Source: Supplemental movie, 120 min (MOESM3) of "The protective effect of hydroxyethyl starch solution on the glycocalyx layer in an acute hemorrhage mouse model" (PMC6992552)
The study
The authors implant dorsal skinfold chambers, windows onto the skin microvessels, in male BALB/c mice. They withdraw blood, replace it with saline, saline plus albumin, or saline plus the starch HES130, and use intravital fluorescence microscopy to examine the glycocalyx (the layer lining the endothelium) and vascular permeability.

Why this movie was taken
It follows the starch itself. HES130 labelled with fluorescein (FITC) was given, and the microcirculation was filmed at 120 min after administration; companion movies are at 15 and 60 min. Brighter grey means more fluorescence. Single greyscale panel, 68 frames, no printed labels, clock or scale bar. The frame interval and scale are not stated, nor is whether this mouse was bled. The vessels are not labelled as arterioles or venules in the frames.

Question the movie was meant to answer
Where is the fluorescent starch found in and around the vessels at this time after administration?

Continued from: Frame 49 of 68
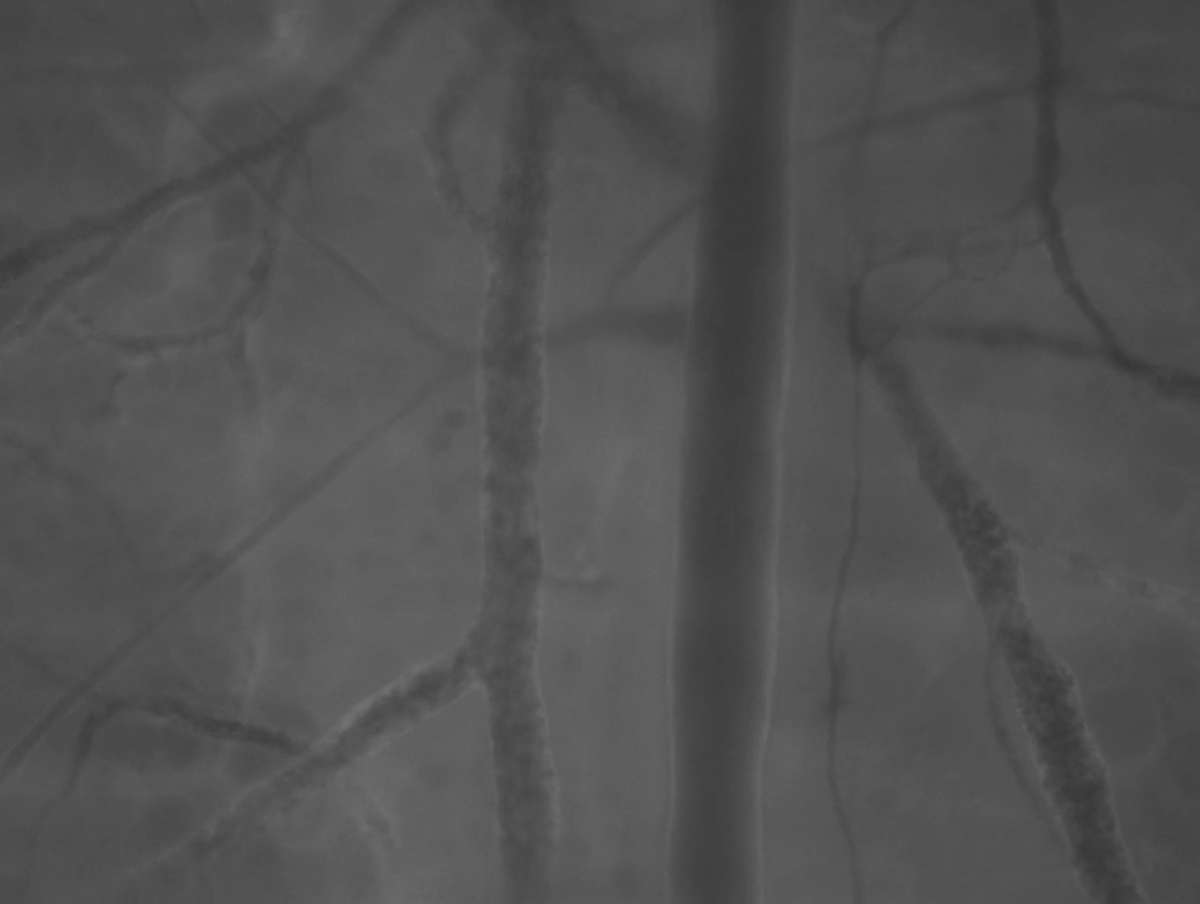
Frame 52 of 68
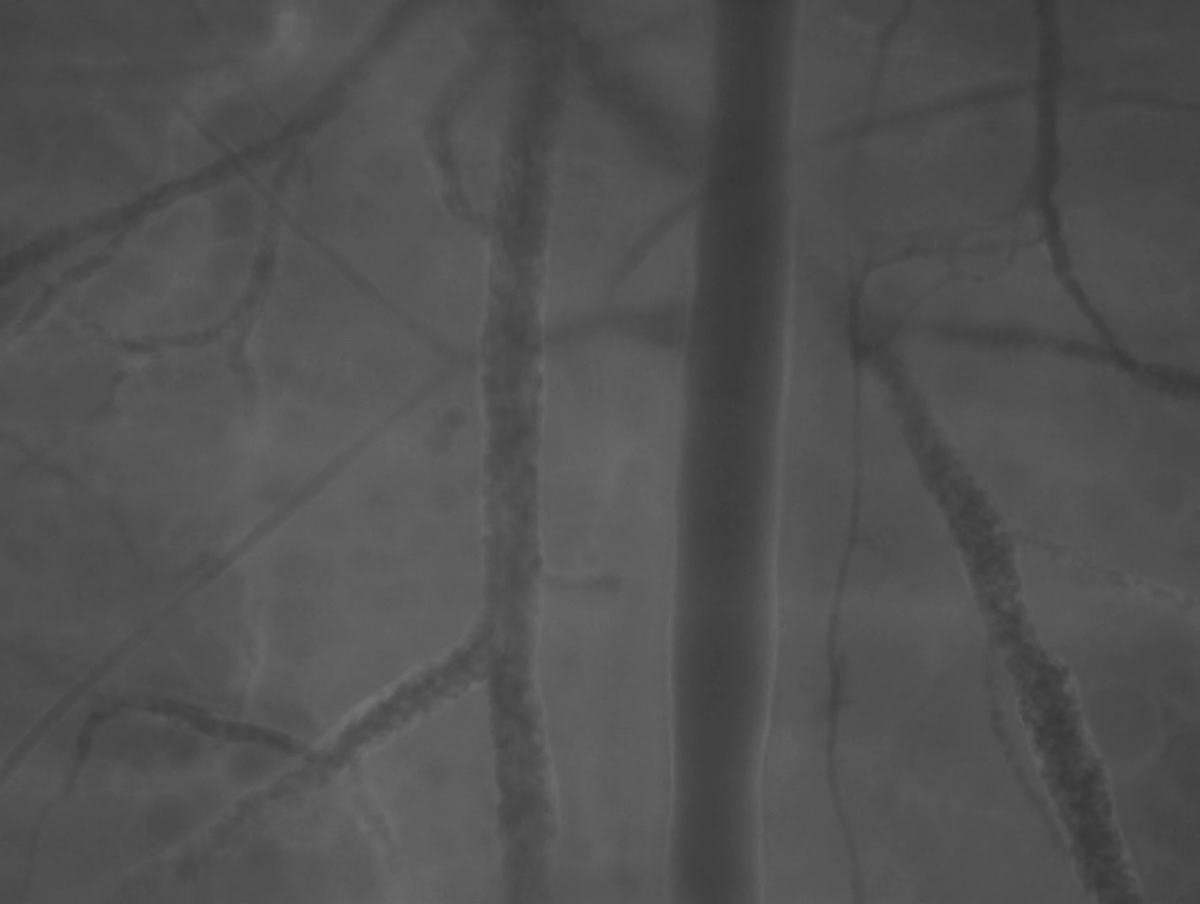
Red cells now load the oblique branch about equally on either side of the small vessel's junction, so the step in darkness has gone. The upstream stretch has darkened back toward the level of the branch nearer the central venule, still with loose clumps. The small vessel's tapering dark tip stays separated from the main stream by a thin pale line, so its inflow is still slight, and the paler stretch it has been carrying inward is now midway along it.

The short side branch fills into a longer dark segment, darkest at its far end, after the clump at its mouth has gone. Because the branch drains into the venule, this is a new group of cells arriving from upstream. The upper loop again holds a nearly continuous, though thin, column to its junction.

The pale line at the small vessel's mouth widens and narrows with cell position, which favours a plasma layer there over fixed wall label alone. Calibres and tissue signal hold, with no new starch leakage evident.

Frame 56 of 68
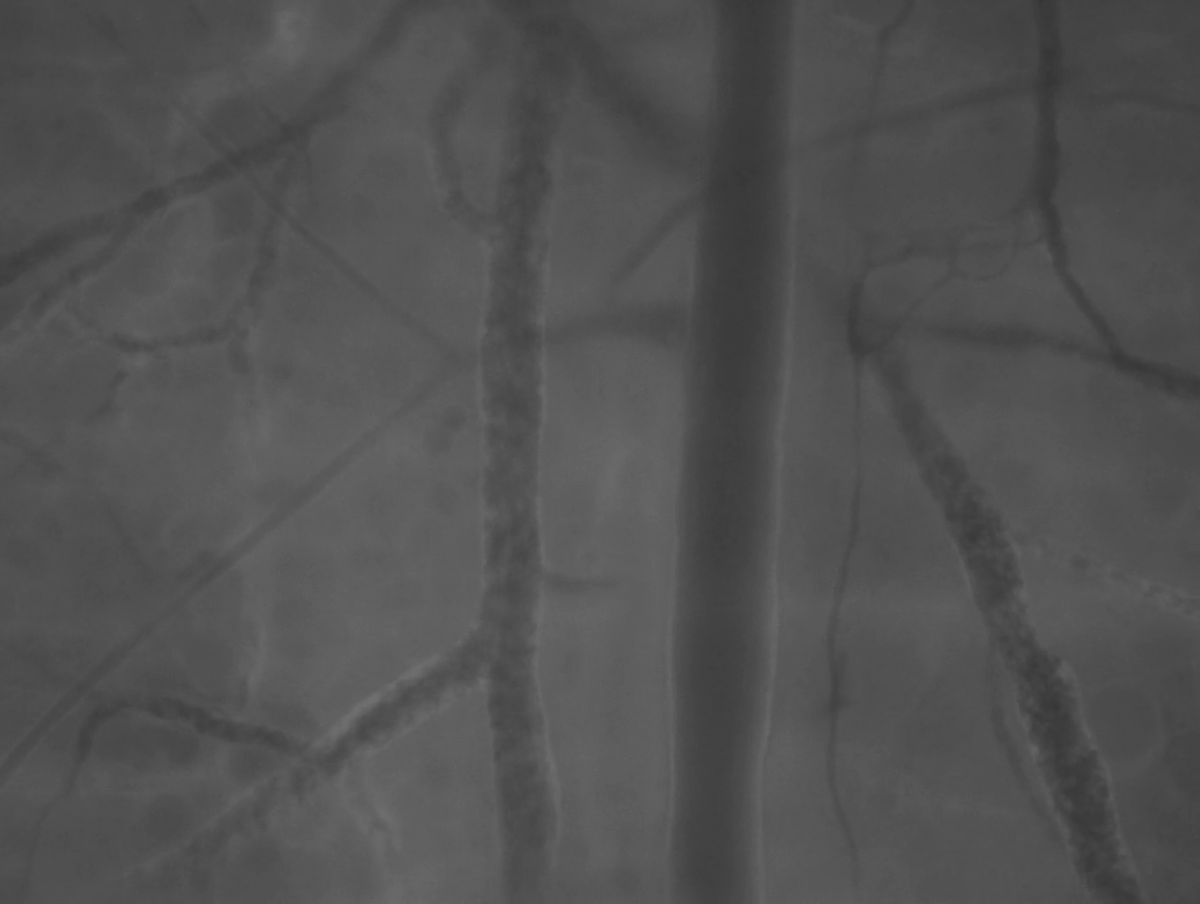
Red cells in the short side branch have moved along it to the central venule. The segment that was darkest at its far end first spreads evenly along the branch, then ends up darkest beside the larger lumen with a thinner, paler tail. Together with the inward movement of the branch's cells, this is a capillary delivering a cell group into the venule.

The oblique branch's stretch toward the central venule turns paler and looser, while its upstream stretch is now as dark or darker. The cell-poor stretch seen upstream a little earlier has probably reached this part of the branch. The small vessel's middle is also paler as its own cell-poor stretch creeps on. The upper loop pales, while a compact dark unit travels down the beaded capillary toward the granular vessel.

The pale margins keep their places beside the vessels, the tissue does not shift, and nothing spreads outward, so new starch leakage is still not evident.

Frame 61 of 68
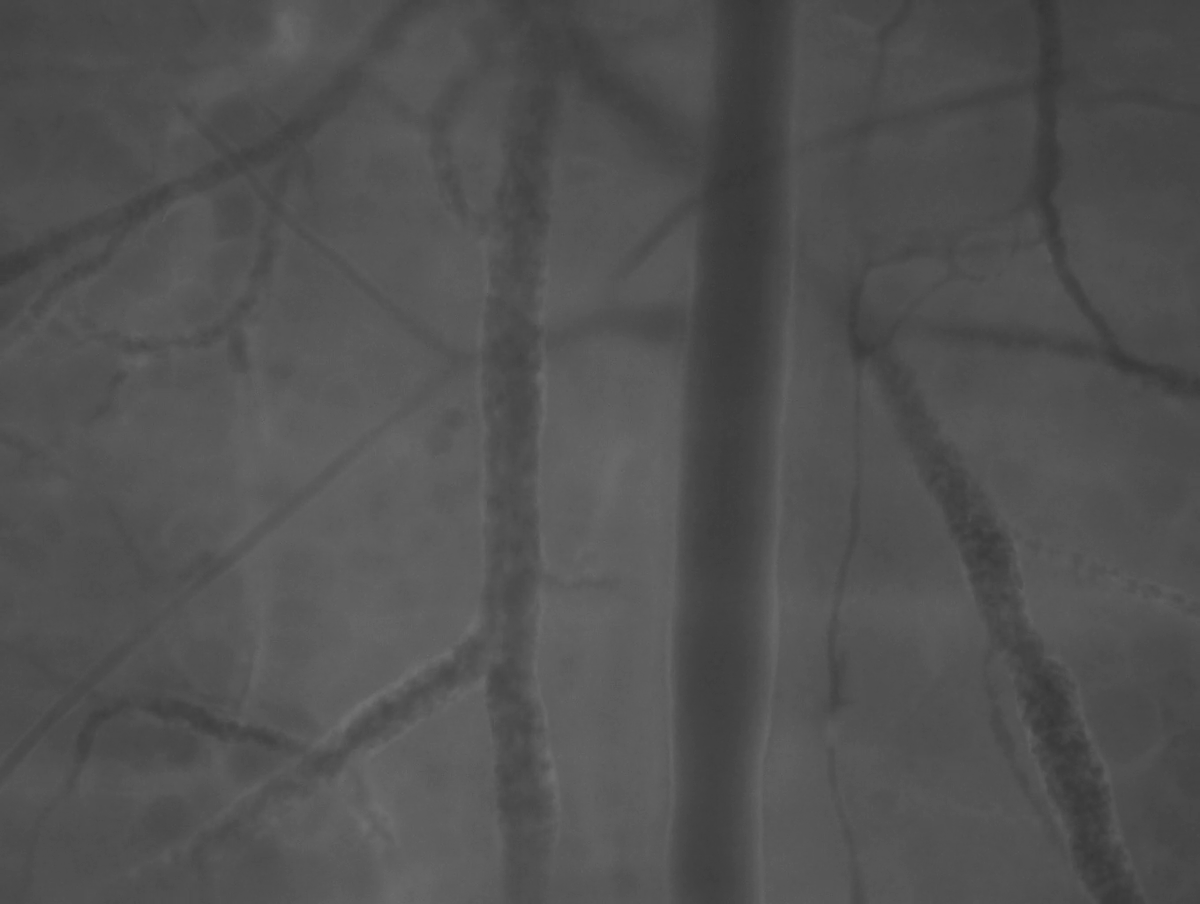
Red cells have cleared from the near part of the short side branch into the central venule. The segment that lay darkest beside the lumen persists briefly, then a small dark clump sits at the mouth and the near part thins to a faint, broken line, while the far part still holds cells on their way in.

The upper loop splits into dark units that stop short of its junction, and the curved capillary's bend becomes thinner and more beaded. In the fine vessel beside the widest one, a bright gap in the unbroken dark column has come into view and runs steadily toward the branching point, about four vessel widths per frame, with dark cells refilling behind it. The gap is slightly brighter than the tissue beside it. Labelled plasma between two cell trains would look this way, so it is a hint that some starch still circulates; a leukocyte travelling in the gap is the alternative.

The larger vessels keep their calibre, and neither their margins nor the tissue brighten progressively, so the surroundings show no visible change in starch.

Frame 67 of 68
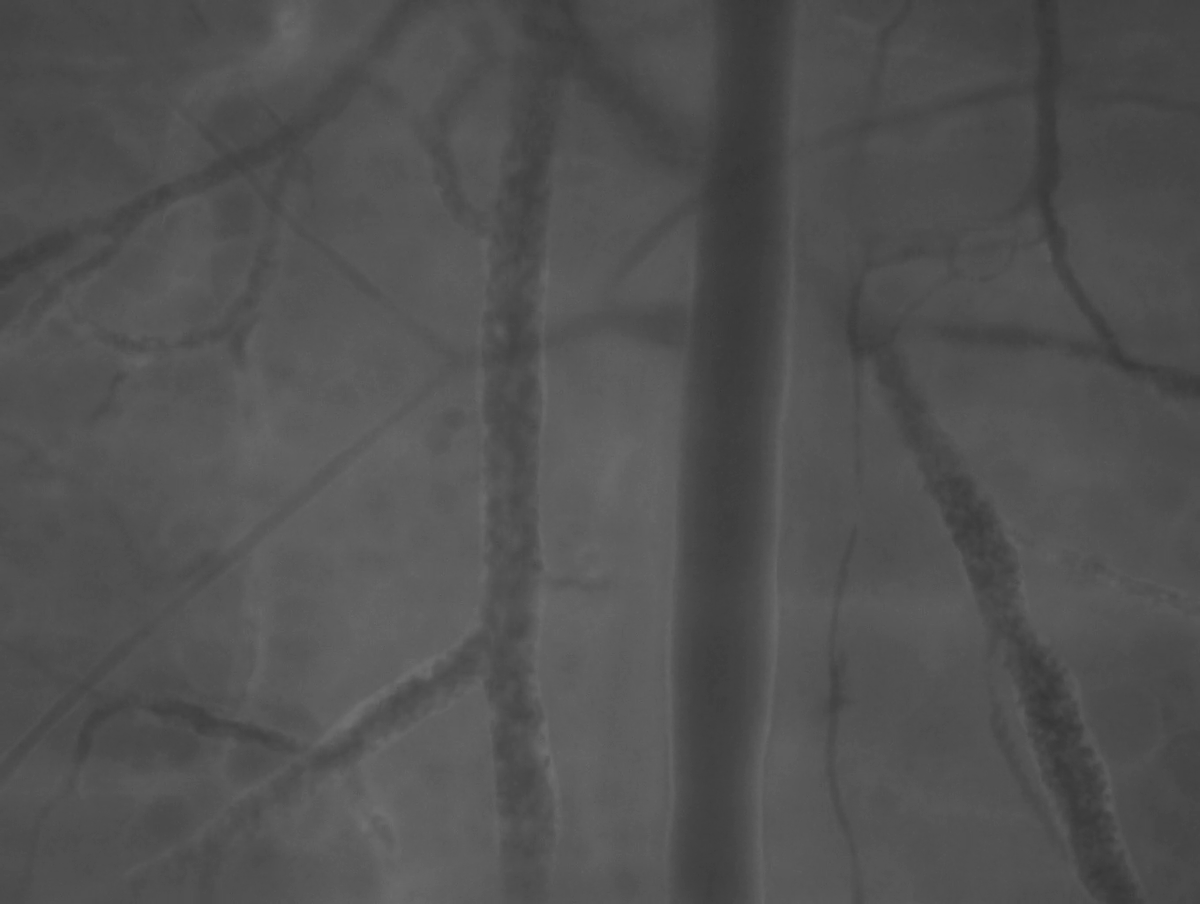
Red cells have returned to channels that were thinning at the last note, so the network carries on with shifting cell traffic in stable vessels. The upper loop's separate units rejoin into a continuous column reaching its junction. The short side branch regains a dark segment beside the central venule as further cells come down it.

In the fine vessel beside the widest one, the same bright gap keeps moving at an even pace, crosses the middle of the vessel and now lies nearer the branching point, with the column closed behind it. Nothing lodged there; a plasma gap between cell trains, or a leukocyte carried within it, is passing through. The beaded capillary keeps spaced dark units along its outer part, while the stretch next to the granular vessel runs paler.

Pale margins persist beside the larger vessels without spreading. They are compatible with starch in the marginal plasma or at the wall two hours after dosing, but this clip cannot separate those, nor tell how much of the steady tissue signal is earlier leakage.

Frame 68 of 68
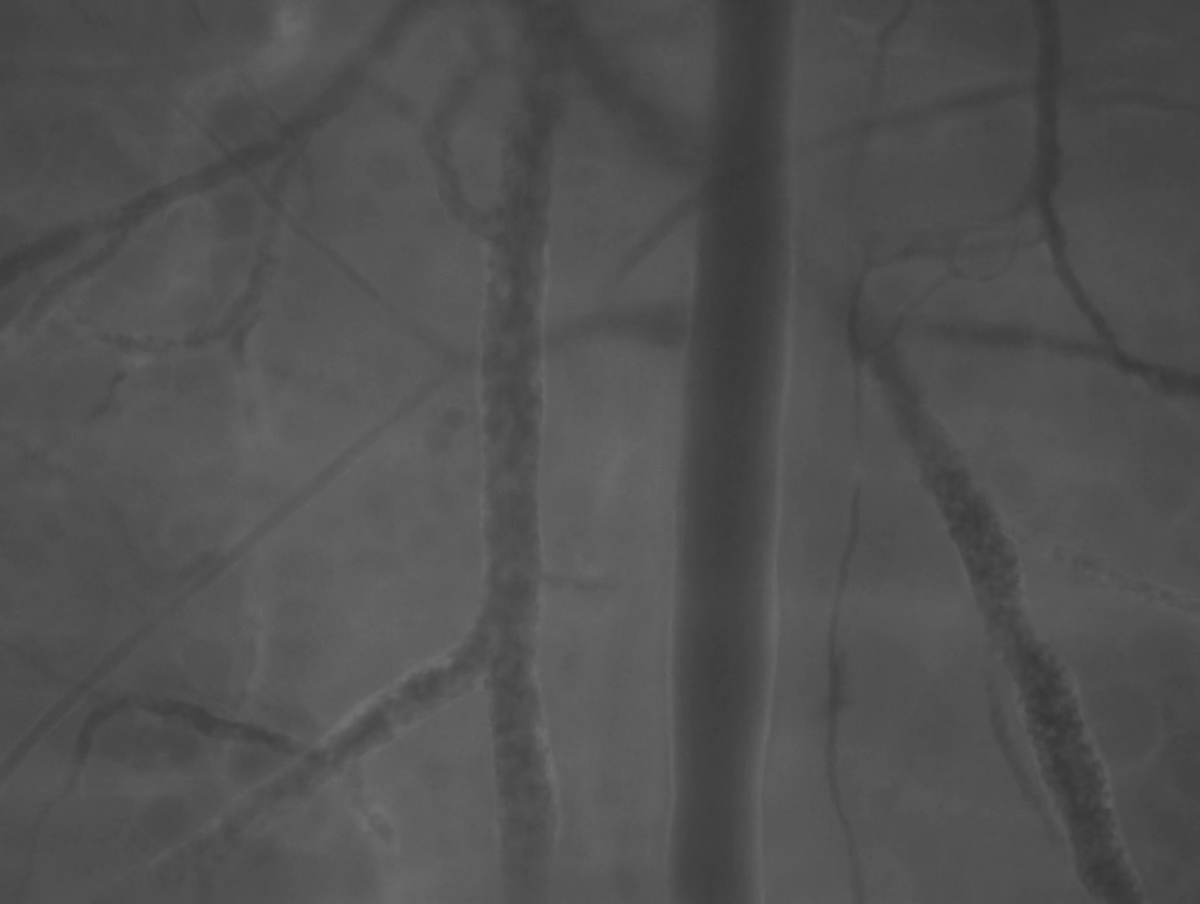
Red cells are still joining at the confluence as the clip ends, with no visible change in the vessels themselves. In the oblique branch the column breaks into coarser clumps with a paler gap between them, and near the mouth its dark content curves along the near wall into the shared lumen. A stream entering the central venule from that side would hug that wall, which fits the inward movement of the branch's cells.

In the fine vessel beside the widest one, the bright gap advances another step toward the branching point and the dark column lengthens behind it. The upper loop and short side branch hold much the same cell load as a moment before.

The bright margins and diffuse tissue signal hold. Label could therefore lie in marginal plasma, at the wall, or partly in tissue at two hours. This clip alone shows no progressive leakage, but cannot establish starch retention or glycocalyx binding without a pre-dose reference and the earlier time points.

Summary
Mouse skin microvessels carry red cells in plasma, behind an endothelial glycocalyx that normally restricts the escape of large molecules. All 68 frames come from about 120 min after labelled HES130; the interval is unstated, so frame numbers are the only clock. Red cells can be followed: the oblique branch, upper loop and short side branch all empty into the central vessel, the small vessel empties slowly into the oblique branch, and the beaded capillary empties into the other granular vessel. These granular vessels are therefore collecting venules. The widest vessel stayed smooth, probably because fast flow blurred its cells, and its direction is unknown. Small channels received cells unevenly. The short side branch filled and thinned repeatedly, with one group moving along it into the venule (52–61). Cell-poor stretches travelled through the curved capillary (24–43), the small vessel (24–68) and the fine vessel (56–68). The oblique branch's upstream part was pale at 38–40 and 44–48, then refilled (50–56). The tissue held still. Calibres, pale margins and tissue signal showed no lasting change, so the clip records shifting cell traffic without visible redistribution of starch.

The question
The movie answers partly. Throughout, the lumens are darker than the tissue, thin bright margins flank the larger vessels, and diffuse signal surrounds them. Companion movies of the same field give the missing reference. The widest vessel's brighter margin exceeded adjacent tissue by about 35% at 15 min, 17% at 60 min and 13% here, and its lumen fell from about equal to tissue at 15 min to about three quarters of it at 60 and 120 min. Exposure is unknown and background could bias these ratios, but they suggest that intravascular and wall-region label fell mainly within the first hour, leaving a faint rim at two hours. Some label probably remains in plasma, since the fine vessel's moving gap was slightly brighter than tissue (57–68), though a leukocyte could contribute. Margins that changed with cell position also favour some plasma contribution. Related work from the same kind of model found labelled HES130 at inner vessel walls at 60 min in mice not given unlabelled HES130 (PMC9870981), but this resolution cannot separate glycocalyx binding from marginal plasma or refraction. No progressive leakage appears; slow or earlier leakage remains possible.

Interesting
First, the converging vessels received uneven cell loads while calibres held. Unequal division of cells at branch points upstream could cause this, or perfusion altered by bleeding or colloid. I am confident of the variation and direction, unsure of the cause. If the frame interval is the same in all three movies, cells in the curved, small and beaded vessels moved about two to four times more slowly here than at 15 and 60 min. Timed recordings with and without haemorrhage would test it.

Second, bright features crept downstream along both walls of the central venule at less than a tenth of the red cells' pace (left wall 1–60, right wall 28–65), and none was found along the widest vessel. Rolling leukocytes would do this, which would matter because glycocalyx loss exposes adhesion molecules. No cell outline is resolved, so confidence is moderate. Labelling leukocytes would decide.

Third, the oblique branch keeps a pale strip along one wall. It could be an asymmetric cell-poor plasma layer, which would expose the glycocalyx to different conditions on opposite walls. Confidence is low because refraction could mimic it. Confocal imaging with separate plasma and glycocalyx labels would test it.

